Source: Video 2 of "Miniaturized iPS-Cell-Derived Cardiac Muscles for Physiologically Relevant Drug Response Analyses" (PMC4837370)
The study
The authors make arrays of very small engineered human heart muscles by seeding cardiomyocytes derived from human induced pluripotent stem cells, mixed with stromal cells (standard mix 1:1) and without added matrix gel, into dogbone-shaped holes in a PDMS stencil. They examine the structure, beating and drug responses of these tissues.

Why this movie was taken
It is part of the basic physiology of the tissues in array format, recorded without electrical pacing. The cardiomyocytes carry the genetically encoded calcium sensor GCaMP6f (green, brighter when cytosolic calcium rises). One field shows six dogbone tissues in two rows of three, long axes roughly vertical; some are cut off by the top or bottom edge. Each has a wider "knob" at either end, meant to anchor it to the substrate, joined by a narrow "shaft". Frame interval, tissue age and scale are not given for this movie; no clock or scale bar is visible.

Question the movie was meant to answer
How does the calcium signal change over time in each tissue, and how does its timing compare between neighbouring tissues?

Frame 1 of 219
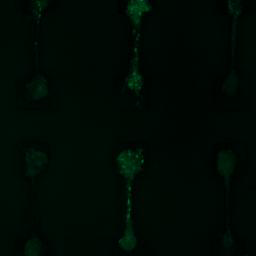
Each of these six heart micromuscles is a mix of iPS-derived cardiomyocytes and stromal cells, pulled into a thin shaft between two knobs meant to anchor it, so that the cells contract against resistance. Immature cardiomyocytes of this kind typically depolarise on their own. Each action potential opens L-type calcium channels, the entering calcium triggers more release from the sarcoplasmic reticulum, and calcium binding to troponin C switches on contraction. SERCA and the sodium-calcium exchanger then clear it. GCaMP6f reports this rise and fall, though more slowly than the voltage change. Gap junctions should let one pacemaking site recruit a whole tissue, whereas the cell-free gaps between tissues should leave each to its own rhythm. Recording without pacing tests that.

The two middle tissues are bright from knob to knob, with punctate signal along their shafts that probably marks individual cardiomyocytes or small clusters. They may be partway through a calcium transient, or may simply hold more cardiomyocytes, more sensor or a higher resting calcium; one frame cannot separate these. The other four are much dimmer, with almost no signal in several shafts, but not all look at rest: the upper left tissue's upper knob already carries bright puncta, while its lower knob does not. Whether each brightness rises and falls will decide.

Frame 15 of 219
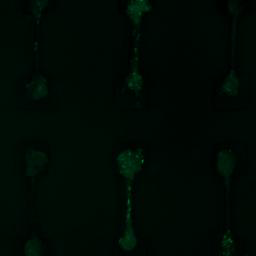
Some ends of these tissues fire calcium transients while others relax, so the array is not beating in unison. Both right-hand lower knobs go from near-dark to bright around frame 5, within about four frames, then stay raised. A fast rise fits voltage-triggered channel opening and store release; the slower fall expected afterwards depends on calcium pumping and sensor unbinding. These two knobs rise almost together, but one pairing could be chance. The upper right tissue's upper knob was already fading at frame 1, so its lower knob may have been recruited late from above, or may pace itself. The lower left tissue's lower knob gives a small transient near frame 7, as its upper knob fades.

In the lower right tissue the transient is so far confined to that knob; its upper knob shows only a spot at its edge, lit around frames 7-11. Its dim shaft may conduct poorly, or the upper knob may hold few reporting cells.

The lower middle tissue was caught on its upstroke, gaining signal until about frame 5, whereas the upper middle was caught on its decline. Both now fade from knob to knob, as does the upper left upper knob, so much of the initial brightness was transient calcium.

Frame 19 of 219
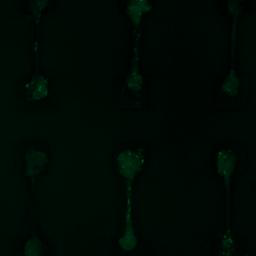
The upper left tissue starts a new calcium transient at its lower end while its upper middle neighbour is still relaxing, further evidence that neighbours keep separate timing. Mid-shaft cells brighten first, around frame 14, and GCaMP6f in the lower knob climbs about three frames later, strongest in a central patch, just as the upper knob finishes relaxing. Excitation may be reaching the lower knob from the shaft, or the shaft cells may simply report it sooner; either way the tissue is not firing as one.

In the lower right tissue the upper knob now brightens at about frame 17, with several bright spots, as the lower one fades. The two ends are therefore active in sequence, roughly 12 frames apart. Slow conduction through a poorly coupled shaft could explain the lag, but so could two independent pacemakers. The mid-shaft stays too dark to show a travelling wave, so only a repeated, fixed delay would favour conduction.

The upper right lower knob and both middle tissues keep dimming, consistent with calcium clearance. The lower left lower knob has also returned close to rest.

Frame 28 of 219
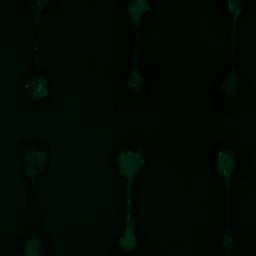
The upper right tissue now fires at its upper knob around frame 25, and the adjoining shaft brightens slightly, while its lower knob fades toward rest. This is a second upper beat, since that knob was already fading at frame 1; the lower knob fired in between, near frame 5. The ends are out of phase, and two readings fit. The upper knob may be the faster pacemaker, recruiting the lower one several frames later through a sparse, slowly conducting shaft, or each end may pace itself. Ordinary conduction along well-coupled heart muscle takes only a small part of a transient, so coupling must be weak in either case. Whether the lower knob now follows will help to decide.

Elsewhere calcium clearance dominates. The upper left lower knob and the lower right lower knob fade gradually, and the lower right upper knob, which rose later, is still brighter. Both middle tissues dim without refiring, and the lower middle one stays brightest, supporting a higher baseline or more sensor. Both knobs of the lower left tissue are at rest after its lower knob's small beat near frame 7.

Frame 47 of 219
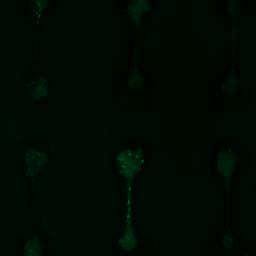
The lower middle tissue fires a new calcium transient just before this frame. GCaMP6f jumps in its upper knob and most of its shaft within about three frames, after a long slow decline, the fast-release, slow-clearance asymmetry expected of triggered store release. Puncta light up together along the shaft, so its cardiomyocytes are probably well coupled. The lower knob trails by under a frame, which hints that excitation arrives from above, close to the limit of this sampling.

The upper left tissue's upper knob fired earlier, around frame 35, after its lower knob had largely relaxed; one mid-shaft cell brightened a frame or two before. This is a third tissue with its ends out of phase. The lower left tissue fires at both ends: its upper knob gives a modest, speckled rise near frame 39, and its lower knob follows near 42, about 35 frames after that end's first beat. The lower right edge spot also returns, around frame 39, without its knob.

Both right-hand tissues relax. The upper right lower knob never followed the upper beat at frame 25, so that excitation failed to cross or the ends pace separately. The upper middle has not refired.

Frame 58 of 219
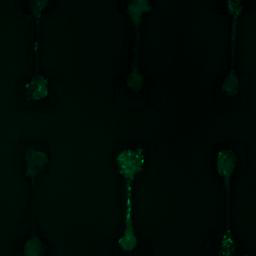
The lower right tissue fires its second visible beat, now almost as a unit. Its lower knob leaves rest around frame 49, some 44 frames after its first beat, and the upper knob brightens within a frame. The lag was about 12 frames before, so it is not the fixed delay of a steady conduction path; loosely coupled pacemakers that have drawn together fit better, although the dark mid-shaft hides any travelling wave.

In the upper right tissue, the upper knob refires near frame 52 and its lower knob begins to rise near 58. Upper-then-lower also fits the first beats, when the upper knob was already fading as the lower fired. The lower knob no longer rises with the lower right one, so their earlier match was probably chance.

The upper left lower knob refires around frame 56, about 39 frames after its last beat and 21 after the upper knob, which is now decaying. Mid-shaft cells brighten about five frames earlier, as before the last lower-knob beat, perhaps a relay or a third pacing site.

The lower middle tissue holds high calcium until near frame 57; its lower knob rises with the rest but by less. The lower left fades, and the upper middle still has not refired.

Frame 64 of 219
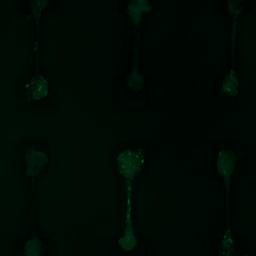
Calcium clearance now dominates the array. In the lower middle tissue, GCaMP6f dims steadily in the upper knob and shaft together, with no site refiring. This is the slow phase expected as SERCA and the sodium-calcium exchanger lower cytosolic calcium, drawn out further by slow sensor unbinding. It is already longer than the roughly three-frame upstroke. Both ends of the lower right tissue also relax, as does the upper right tissue's upper knob.

The exception is the upper right tissue's lower knob, whose weak rise at frame 58 grows into a clear transient with a bright patch. Its two visible beats are over 40 frames apart, against under 30 for the upper knob, so the ends are not following each other one-for-one. Separate pacemakers could explain this, but so could a conduction block that passes only alternate beats.

The upper left lower knob stays raised while its mid-shaft cells fade. The upper middle and lower left tissues remain quiet.

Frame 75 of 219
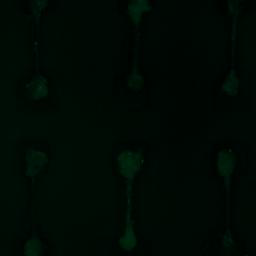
The whole array is now moving toward diastole, with no knob showing a clear new upstroke. The shared quiet is not synchrony, because these tissues fired at different times and are only now all in the clearance phase.

In the lower middle tissue, the puncta along the shaft and in the upper knob fade together over many frames, leaving a more diffuse signal. About 30 frames after its upstroke, it still outshines most neighbours. Its lower knob, which rose least, also dims least, so much of that end's brightness is probably resting calcium or strong sensor expression.

The upper left, upper right and lower right lower knobs also lose their bright patches. Two small sites go against the trend. The spot at the edge of the lower right upper knob lights again at frame 68, after 7 and 39, without recruiting the knob, so it is probably a poorly coupled cell or cluster beating on its own. In the upper left tissue, one mid-shaft cell relights near frame 72 while both knobs are dim. It also brightened before each knob's last beat.

The upper middle tissue has not visibly refired since frame 1, so its interval exceeds roughly 75 frames.

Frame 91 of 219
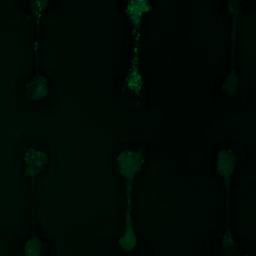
The upper middle tissue finally fires, and it does so as a unit: GCaMP6f jumps in both knobs and as puncta along the whole shaft between frames 88 and 91. The shaft and lower knob lead the upper knob by just under a frame, so excitation probably spreads upward through well-coupled cardiomyocytes. The long silence was therefore slow pacing, not inability to fire. Its interval of at least 90 frames is about double that of several neighbours, so pacing rate varies widely across the array.

The upper left upper knob refires around frame 76, about 42 frames after its previous beat, and mid-shaft cells brighten again near 89. One mid-shaft cell has thus lit about twice per knob cycle, once before each knob. It may be a faster site that each knob follows only on alternate beats, or two overlapping cells.

The lower left lower knob fires near frame 78, a regular 36-37 frames on. Its upper knob follows in speckles near 84, some 45 frames after its own last beat; it led the lower knob last time, so these ends do not keep a fixed order.

The lower middle and upper right tissues keep relaxing. The lower right has not refired, 42 frames after a beat that followed the previous one by 44.

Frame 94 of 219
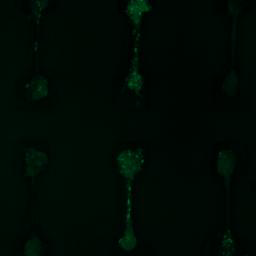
The lower middle tissue fires again, about 46 frames after its last beat. GCaMP6f rises first along its shaft and in its lower knob, near frame 92.6, and the body of the upper knob follows about a frame later. That order weakens my earlier idea that excitation arrives from above. A pacemaking site in the shaft or lower end is possible, though the lead is close to the sampling limit and cells may differ in how soon they report.

The lower right lower knob also refires near frame 93, with many puncta by frame 94. Its upper knob shows only a spot so far. The interval of about 44 frames matches the one before, so this end is keeping a steady rhythm.

The upper left lower knob refires at frame 94, some 38 frames after its last beat and 18 after its upper knob, against 21 in the previous cycle, while the upper knob decays. These three upstrokes cluster, but the tissues' differing earlier timing makes coincidence likelier than coupling. The upper middle tissue stays high; the lower left upper knob begins to fade.

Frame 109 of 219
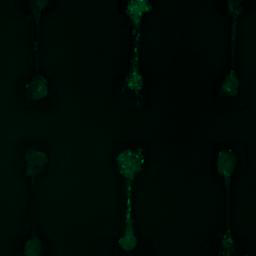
The upper right tissue fires in the same order as its last beat. GCaMP6f rises in its upper knob near frame 98, and its lower knob follows near 106, with a bright patch by 109. The lag was about 6 frames last time and is about 8 now, and the lower knob's first beat also came while the upper one was fading. The upper end may therefore drive the lower through a poorly conducting shaft, with the upper beat at frame 25 failing to cross. The varying lag still allows loose coupling between two pacemakers.

The lower right upper knob fires near frame 95, about 2 frames after its lower knob. Lags of roughly 12, under 1 and now 2 frames suggest loosely coupled ends, not one fixed path. Its edge cells light again around frame 104, some 9 frames after the knob, although they led it by 10 or so on the first two beats. Their rhythm, about 30-36 frames, is evidently not tied to the knob.

Elsewhere calcium clearance dominates. The lower middle upper knob and upper left lower knob fade after peaking near frames 97-99, and the upper middle tissue dims slowly from knob to knob.

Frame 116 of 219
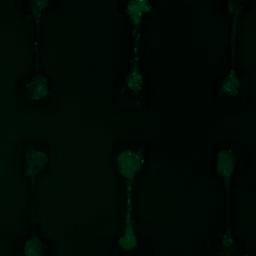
The upper left tissue's upper knob begins another beat. GCaMP6f rises there by frame 116, about 40 frames after its last beat, while the lower knob is still relaxing. The gap from a lower-knob beat to the next upper one has grown, from about 18 to 20 to 22 frames, so the ends are not holding a fixed offset. They are sliding past each other slowly, as two pacemakers of slightly different rate would, although weak coupling may be slowing the slide. A mid-shaft cell brightened near frame 110, some 7 frames before the knob. It may be relaying or starting excitation, but its own lead has also lengthened.

The lower left tissue's lower knob starts to rise from about frame 114, some 38 frames after its last beat, while its upper knob stays quiet.

Both middle tissues continue clearing calcium, with puncta fading along their shafts and in the knobs toward a diffuse residual signal. The lower right lower knob also dims, whereas the upper right lower knob, which fired last, stays raised.

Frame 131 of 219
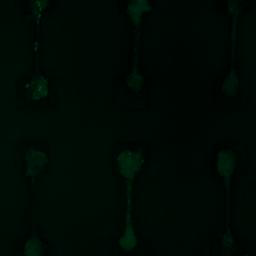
The upper left tissue is again active from its upper end to its lower end. GCaMP6f in its upper knob, faint at frame 116, is clearly raised by 119. Mid-shaft cells brighten around frame 127, and the lower knob fires by 131, some 37 frames after its last beat. The shaft has led the lower knob by a steady 3-5 frames on every beat, which favours a short relay or a shaft site driving that knob. The lag between the knobs is not steady: it has fallen from about 21 to 18 to 15 frames. A single slow relay from knob to knob should keep its delay, so two pacemakers of similar rate, at most weakly coupled, fit better.

The lower left lower knob completes its beat, peaking around frames 118-121 and fading by 127, while its upper knob stays silent. Its lower end is therefore a regular pacemaker that the upper end does not always follow.

Elsewhere clearance dominates. The upper middle tissue loses its puncta from knob to knob, nearing rest about 40 frames after its upstroke. The upper right lower knob also dims, with most of its bright patch gone by 126. The lower middle tissue fades more slightly, and the lower right has not refired.

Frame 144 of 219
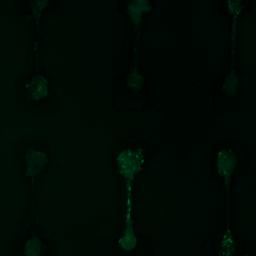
The lower middle tissue fires again, and the shaft and lower knob again lead. GCaMP6f puncta sharpen along the shaft by frame 142, the lower knob rises with them by a smaller amount, and the body of the upper knob follows just under a frame later. This repeat strengthens the case for a pacemaking site in the shaft or lower end. The interval is about 50 frames, against 46 before, so this tissue is slow but fairly regular.

The lower right tissue now leads from its upper end, though narrowly. Its edge cells light at frame 135, the upper knob brightens near 138, and the lower knob lights in puncta about a frame later. Its lag has moved from 12 frames one way to one frame the other, so either end can probably lead, through competing, loosely coupled pacemakers.

The upper right upper knob refires near frame 138, some 40 frames after its last beat; its lower knob has not yet followed. The upper left lower knob peaks near 135-137, then declines as calcium clears. The lower left tissue stays quiet, its upper knob already past its earlier 45-frame interval.

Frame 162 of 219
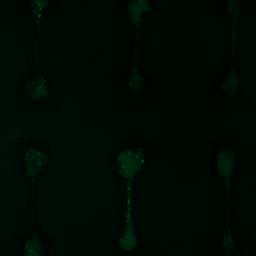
The upper left tissue's upper knob fires again near frame 156, with GCaMP6f puncta brighter by 159. That is about 39 frames after its last beat; its intervals have shortened from 42 through 40, approaching the lower knob's 37-38. A mid-shaft cell again brightens first, around frame 148-149, some 7 frames ahead. This suggests the shaft may lead the upper knob as well as the lower, which complicates a simple upper-to-lower relay.

The lower left tissue fires at both ends. Its lower knob rises near frame 155, about 39 frames after its last beat, and its upper knob refires in speckles near 157, over 70 frames after its own. The lower end is therefore steady and the upper irregular, perhaps because it answers only some beats, although the order and lag of the two ends have also varied.

In the upper right tissue, the upper knob relaxes but the lower knob shows no clear rise some 20 frames on, well past the earlier 6-8 frame lag. Failed conduction or loosely coupled pacemakers fit better than a reliable relay.

The lower middle tissue holds its peak until about frame 153 before clearing calcium. In the lower right, the upper knob decays before the lower.

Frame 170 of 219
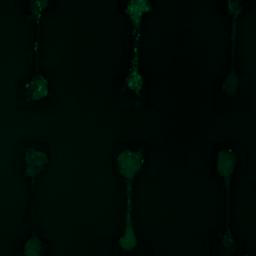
The upper middle tissue fires its second full upstroke, roughly 80 frames after the last, so its slow pacing is real. The order repeats: GCaMP6f brightens first in the lower knob and adjoining shaft by frame 169, and the upper knob follows by 170. Excitation probably spreads upward through well-coupled cardiomyocytes, crossing in about a frame.

The upper left lower knob refires at 169, some 38 frames after its last beat. Mid-shaft cells lit by 165-166, again about 4 frames ahead. The upper knob led by about 13 frames, after leads of 21, 18 and 15. That shrinking lag weakens a fixed relay and better fits two pacemakers of slightly different rate, with the smaller recent step hinting that weak coupling may be holding them. Its match with the upper middle tissue is probably chance, since that neighbour stayed silent at frame 131.

The lower right edge cells light again at 168, about 29-36 frames apart on successive appearances. They light whether their knob is active or at rest, so they have their own rhythm.

The upper right upper knob begins to rise at 170. The lower middle and lower left tissues keep clearing calcium.

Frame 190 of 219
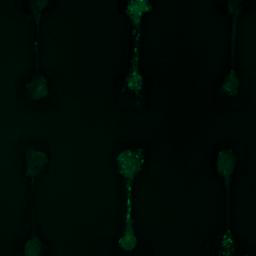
The lower right tissue now leads clearly from its upper end. GCaMP6f spots spread through its upper knob from frame 173, peak near 177-180 and fade by 187, whereas the lower knob fires in puncta only near 179. Its lead has passed from lower knob to near-simultaneous to upper knob, so the ends are probably loosely coupled pacemakers rather than one fixed conduction path. The edge cells have preceded this knob on most of its beats, by 3 to 11 frames, but once lit only after it and once with no knob beat near, so they may sometimes trigger it without controlling it.

The upper right lower knob fires near 175, about 70 frames after its last beat and 5 after its upper knob rose at 170. Conduction downward is probably intermittent, with the upper beat near 138 having failed to cross.

The lower middle tissue refires from knob to knob by 190, a regular 46 frames on. The lower left lower knob starts to rise again at 190, on its own 36-39 frame rhythm. The upper middle stays high, its calcium clearing slowly. In the relaxing upper left tissue, the mid-shaft cell has brightened again near 187 while the upper knob is still dim, as before earlier beats.

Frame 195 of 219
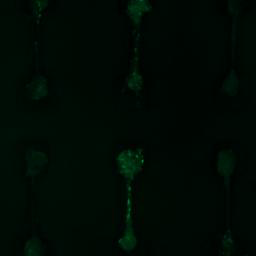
The upper left tissue's upper knob fires again: GCaMP6f puncta appear there and in the adjoining shaft at frame 194 and strengthen by 195. The interval is about 38 frames; successive intervals have shortened from 42 to 40, 39 and 38, drawing close to the lower knob's 37-38. The mid-shaft cell brightened about 7 frames earlier, as before the last two beats. Shaft cells therefore remain candidates as initiators or relays, although the shaft between cell and knob is too dark to show a spreading wave. The lower knob is still at rest.

The lower left lower knob fires near frame 191-192 and peaks by 194, about 36 frames after its last beat, while its upper knob stays quiet.

The lower middle tissue completes its upstroke: its upper knob keeps gaining puncta until about frame 193, then plateaus, brightest in cells along one edge. The shaft and lower knob had led by about a frame, as in the last two beats.

In the upper middle tissue, calcium clearance becomes clear as puncta dim along the shaft and in the lower knob. The lower knobs of both right-hand tissues also relax.

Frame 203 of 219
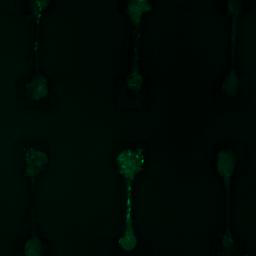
The lower left tissue's upper knob fires again: GCaMP6f speckles appear along its outer edge by frame 202 and spread slightly by 203. The interval is about 45 frames, after 45 and then 73, so its shorter rhythm has returned after one long gap. The gap falls short of two full cycles, so an erratic pacemaker seems likelier than a single dropped beat. Its lower knob, which fired about ten frames earlier, is already fading; the two ends have now fired in both orders with varying lags, so they are loosely linked at most. The start in scattered edge cells suggests that few reporting cardiomyocytes are recruited at first.

In the upper left tissue, the upper knob stays active and mid-shaft cells light by 202-203, including some on the lower-knob side of the earlier cell. The lower knob is still dim, and shaft cells have preceded it before, so the shaft again leads that end.

The upper middle tissue clears calcium quickly, losing shaft and lower-knob puncta. The lower middle tissue barely dims from its plateau, while the lower right lower knob nears rest.

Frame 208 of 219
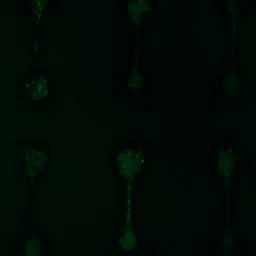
The upper left tissue's lower knob fires again: GCaMP6f rises at frame 206 and strengthens through 208 in a central patch and cells along one side, about 37 frames after its last beat. Mid-shaft cells were already lit, about four frames ahead, as before. The upper knob led by about 12 frames, after leads of roughly 21, 18, 15 and 13. The steps are getting smaller, because the upper knob's intervals have shortened while the lower knob's stay near 37-38. That fits two weakly coupled pacemakers, the upper being pulled toward a stable offset behind the faster lower end, although drift of two uncoupled rates is not excluded.

The lower right edge cells light by 205-206, again about 37 frames on, while their knob stays quiet. This supports their own rhythm and may herald its next beat.

The lower middle tissue leaves its plateau, with puncta dimming in the upper knob and shaft together as calcium clears. The lower left upper knob reaches its usual small, speckled peak, so few reporting cells take part even in a full beat there.

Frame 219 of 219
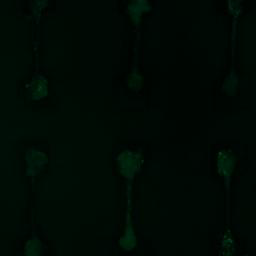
The lower right tissue again fires from its upper end. Its edge cells were already lit when GCaMP6f puncta spread through the upper knob from frame 212, and the lower knob lights in puncta by 219. Both ends beat about 39 frames after their last upstrokes, and the upper end's lead of roughly 6 frames repeats. The upper end, perhaps started by its edge cells, may now be driving the lower one. Loosely coupled pacemakers remain possible, since earlier beats ran in other orders and the mid-shaft stays dark.

The upper right upper knob also refires near 210, about 40 frames on. Its lower knob has not followed by the end, 9 frames later. That is already slightly beyond the 5-8 frame lag of its conducted beats, so this may be another failure, but the movie stops too soon to be sure.

Calcium clearance proceeds elsewhere: the lower middle shaft loses its puncta, and the upper left upper knob dims before the later-firing lower knob. Across the movie, unpaced neighbours kept different rhythms. Four tissues' ends fired separately, whereas the two middle tissues fired as units.

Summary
Each micromuscle is a cardiomyocyte network that excites itself. Spontaneous depolarisation should open L-type calcium channels and trigger store release, and SERCA and sodium-calcium exchange then clear the calcium. GCaMP6f shows this asymmetry: upstrokes take a few frames, declines ten or more. Both middle tissues fire as units, probably through good coupling. The upper middle fires at 89 and 169, its lower end and shaft leading by under a frame; the lower middle fires near 47, 93, 143 and 189, all parts within about a frame. The other four fire at their two ends separately. In the upper left, the upper knob fires near 35, 76, 116, 156 and 194, and the lower near 17, 56, 94, 131, 169 and 206, each time a few frames after mid-shaft cells. In the upper right, the lower knob follows the upper by 5-8 frames after some beats (52, 98, 170) but not others (25, 138). The lower right's leading end changes from lower to upper. In the lower left, the lower knob is regular (7, 42, 78, 116, 155, 192) and the upper irregular (39, 84, 157, 202). Loosely coupled pacemakers and intermittent conduction within tissues best fit these patterns, but voltage and contraction were not measured.

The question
Partly answered. Calcium rises quickly and falls slowly in every tissue, and neighbouring tissues are not synchronised. At frame 58 the upper left lower knob, lower middle and lower right are bright while the upper middle rests; at 170 the upper middle and upper left fire while the lower middle and lower right knobs are near rest; at 219 the lower right fires while both middle tissues rest. Intervals are about 37-42 frames in the upper left, 35-39 in the lower left lower knob, 39-46 in the lower right lower knob, 46-50 in the lower middle and 80 or more in the upper middle. Occasional coincidences, such as 92-94 and 169-170, are not maintained. In the authors' brightfield movie of another array, tissues also keep their own times, but both knobs of each of four tissues examined move together on each beat; separate ends may therefore reflect the sparse shafts here, although a shared shaft could also pull both knobs. Rates in beats per minute cannot be given without the frame interval, few cycles were recorded, and cropped knobs and dark shafts hide where some beats start.

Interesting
First, the upper left tissue's upper-to-lower lag shrinks by ever smaller steps, about 21, 18, 15, 13 and 12 frames, as the upper knob's interval shortens from 42 toward the lower knob's 37-38. Its ends may be weakly coupled pacemakers settling into a stable offset; in a model of coupled cardiomyocytes, the steadier cell rather than the faster one sets the shared rhythm [PMC5684290]. One mid-shaft cell brightens about twice per cycle, before each knob, and could be part of the link. I am confident of the trend, less of the cause: the lower knobs of the upper left and lower left tissues, with no visible contact, also stay 13-16 frames apart for five beats, so similar rates can mimic locking. Longer, faster recording, then cutting the shaft or blocking gap junctions, would test it.

Second, edge cells on the lower right upper knob light near 7, 39, 68, 104, 135, 168 and 205, a rhythm slightly faster than their knob's. They precede five of its six beats, by 3-11 frames, but light once after it and once with no beat near. They may be a local pacemaker whose excitation only sometimes escapes. I am fairly sure of the rhythm and unsure of the control. Ablating or optogenetically silencing them should change the leading end if they drive it. Block across stromal cells could explain failures here and in the upper right shaft: in fused spheroids, excitation crossed a fibroblast segment late, and failed in 9 of 35 tissues [PMC5929561].

Third, the tissue with the longest interval, the upper middle, is one of the two that fire as a unit. Strong coupling may load its pacemaker cells electrically; engineered pacemaker spheroids drove neighbouring myocardium better when coupling to it was reduced [PMC6864514]. Its cell mix may differ instead. With so few tissues this is only a guess. Staining for connexin 43 and cardiomyocyte fraction across many tissues of known rate would test it.

